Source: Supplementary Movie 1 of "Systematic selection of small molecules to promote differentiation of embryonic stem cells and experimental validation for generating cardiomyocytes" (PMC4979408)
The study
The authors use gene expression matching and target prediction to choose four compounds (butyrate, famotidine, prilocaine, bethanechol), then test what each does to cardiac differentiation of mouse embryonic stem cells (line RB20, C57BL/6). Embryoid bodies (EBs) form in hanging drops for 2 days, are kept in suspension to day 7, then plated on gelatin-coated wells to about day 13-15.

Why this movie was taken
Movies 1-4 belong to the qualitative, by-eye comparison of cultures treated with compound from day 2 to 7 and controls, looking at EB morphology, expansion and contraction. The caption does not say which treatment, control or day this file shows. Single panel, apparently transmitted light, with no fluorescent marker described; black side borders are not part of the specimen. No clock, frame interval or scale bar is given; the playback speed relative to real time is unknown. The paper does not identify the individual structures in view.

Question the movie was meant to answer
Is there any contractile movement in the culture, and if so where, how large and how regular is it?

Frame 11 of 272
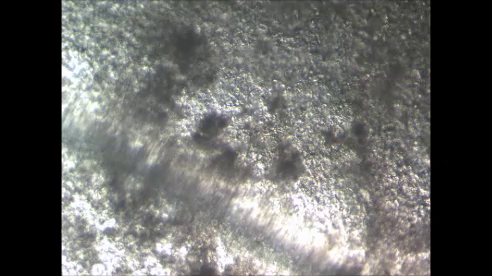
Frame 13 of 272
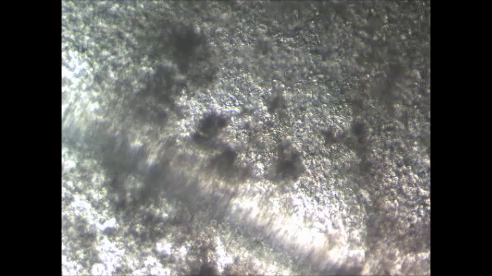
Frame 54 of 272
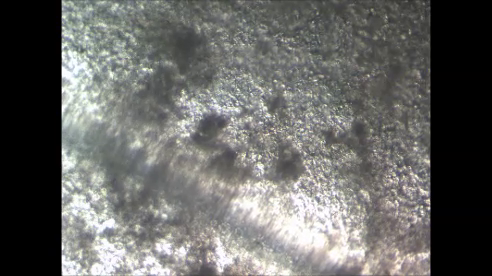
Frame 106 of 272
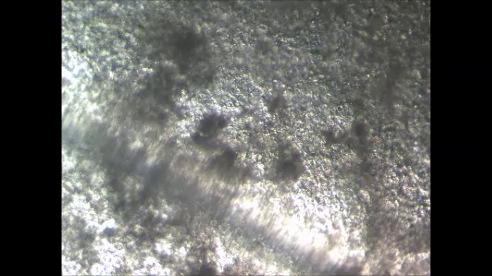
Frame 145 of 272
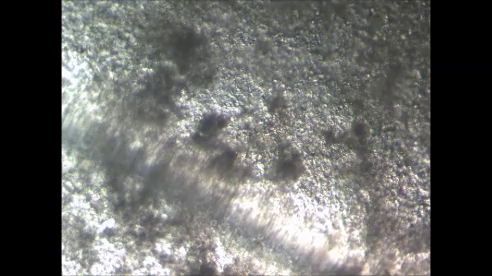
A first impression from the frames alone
The tissue that moves first gives a short twitch and is released while the rest of the outgrowth is still being pulled. In the kymograph beside the largest aggregate, the resting texture is interrupted on each beat for only about two to four frames, mainly in the part of the line nearer the band. The notes put the outgrowth as a whole beyond half displacement for about half of a 13-frame cycle, and at frame 13 the first-moving tissue already slips back while the band is still being drawn in. The tissue therefore seems to follow a loop, with different outward and return paths. A passive sheet towed by one patch would be expected to keep the tissue next to the source displaced at least as long as distant tissue. Probable explanations are a second, later or stronger contractile region that stretches the first, or a travelling contraction. Sarcomeres of early-activated muscle can be stretched by later-activated muscle, as in dyssynchronous heart. Viscoelastic lag in the sheet could also contribute.

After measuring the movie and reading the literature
Two beating regions take turns pulling the tissue
In one stem-cell culture, in 20 of 20 well-sampled beats, a region around the main clump shortened first and a second region shortened about a fifth to a third of a beat later, and in 19 of the 20 the tissue between was pulled one way and then past its resting place the other way.

What cannot be tested comes first. There is no voltage, calcium, clock or scale bar, so the cause of the delay described here is inferred. The claim covers one culture in one movie. The full pattern was found in 0 of the 3 other movies, though these have few images per contraction.

The culture beats regularly, about once every 12.5 frames. Only about 119 of 272 frames are distinct, giving 5 or 6 images per beat. I folded the beats onto one cycle, tracked texture everywhere, and then checked the order inside single beats.

The first reader's observation holds. Tissue beside the largest aggregate makes a main excursion lasting 0.26 beat, about 3.3 frames, while the band stays beyond half displacement for 0.32-0.44 beat. At frame 13 the near tissue is slipping back while the lower band is still moving in.

Tracking adds that the near tissue is not merely released. In 19 of 20 well-sampled beats it crosses its resting place and is pulled the other way (16 of 20 at a stricter threshold). Block matching agrees. A true loop at that spot is only weakly above the synthetic control (0.30 against 0.19), whereas in the upper band it is clear (0.84 against 0.12).

The reason lies in where tissue shortens. The patch by the aggregate shortens first. Left, band and lower-left patches follow in 20 of 20 beats, by 0.22, 0.19 and 0.30 beat. In 19 of 20 beats the early patch has nearly relaxed while the lower left is strongly shortened. One patch towing a passive sheet should not produce this, although I did not simulate a sheet with viscous lag.

This supports the reader's "second, later region or travelling contraction". It does not support stretching of the early muscle as the main cause: that patch exceeded rest area by more than 1% in 0 of 20 beats. Against this, its late principal strain is slightly positive, about 0.7%, and tissue elsewhere extends by 3.9%. Onsets form two groups, but smoothing partly fills the dip between them, and a smooth wave was not simulated. Two territories against one wave therefore remains open.

In Movie 3, paths rotate in one sense at each point wherever measurable, without reversal; in Movie 4 they are nearly straight; Movie 2 gave one unexplained apparent reversal in 17 beats.

The source paper judges contraction only by eye; Figures 1-3 and S1 show no motion. Video strain maps with several contraction origins and propagation are known (PMC6895104). What is left as new is this example and its to-and-fro towing.

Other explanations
1. Later muscle stretches the early muscle (reader's leading mechanism): 10% as a main cause. Early patch area exceeded rest by more than 1% in 0 of 20 beats; largest late principal strain there is about +0.7 to +0.8% against -4.5% earlier. Against my view: that small lengthening exceeds rest values of 0.06-0.1%, and tissue at (195,140) extends by 3.9%, so some stretch is real, but of tissue not shown to be early muscle.
2. One patch towing a viscoelastic sheet: 3%. Lag can open loops but should not move the convergence site, make a second 5% shortening far off, or carry near tissue past rest. The one-mode synthetic test had no viscous lag, so a lagging sheet was not simulated.
3. Stage, focus or oblique-light effects: 3%. Directions differ by place at one phase, the right edge moves little, texture correlation is mostly 0.87-0.99. Out-of-plane motion could alter amplitudes.
4. Codec or folding artefact: 2%. Order holds in single beats, block matching agrees.
5. Two independent pacemakers: under 2%. The lag is fixed, sd 0.02-0.04 beat in 20 of 20.

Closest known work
PMC6895104 (nearest; passages read): strain maps from video of spontaneously beating heart cells with several contraction origins, their timing and mechanical propagation. Same kind of finding and method. Left as new: this mouse embryoid-body outgrowth and the to-and-fro towing of tissue past rest, which the passages read do not describe.
PMC7511828 (passages read): human iPSC sheets with motion vectors and field potentials; contraction starts at several sites, relaxation is ordered in space, passive stretch is suggested. Differs in cell source and in having electrical data.
PMC13628578 (passages read): some human iPSC chips beat in synchrony, others carry slow waves (1.4 cm/s in one). Same distinction, by voltage dye.
PMC10716988 (passages read): early shortening then rebound stretch in dyssynchronous ventricles; that stretch is at most small here.
Searches for mouse embryoid-body outgrowths found no match, but were limited.

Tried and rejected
Three early phase assignments failed because too many frames were removed or the skip near frame 153 was bridged; two segments were fitted separately. No copied clip: smallest difference between non-identical images 1.66 grey levels. My first reversal count, 20 of 22, included a segment cut by the skip and a partial first beat; it is replaced by counts on 20 well-sampled beats. Width of displacement magnitude misleads because near tissue has a second, reversed lobe. Speeds differ by estimator (539 against 1050-1190 px per beat), so none is claimed. Keyframe steps in Movies 2 and 4 mimic displacement in dark areas. Other movies: Movie 3 path rotation was measurable in 6 of 10, 5 of 9 and 3 of 7 beats at three points, all same sign within a point, 22-101 degrees, with 0 reversals in 26 point-beats. Movie 4: 0 reversals in 24 point-beats, rotation mostly within 12 degrees (one of 22). Movie 2: 1 apparent reversal in 17 beats, a single event not examined further. These movies have few images per contraction, so absence is weak evidence.

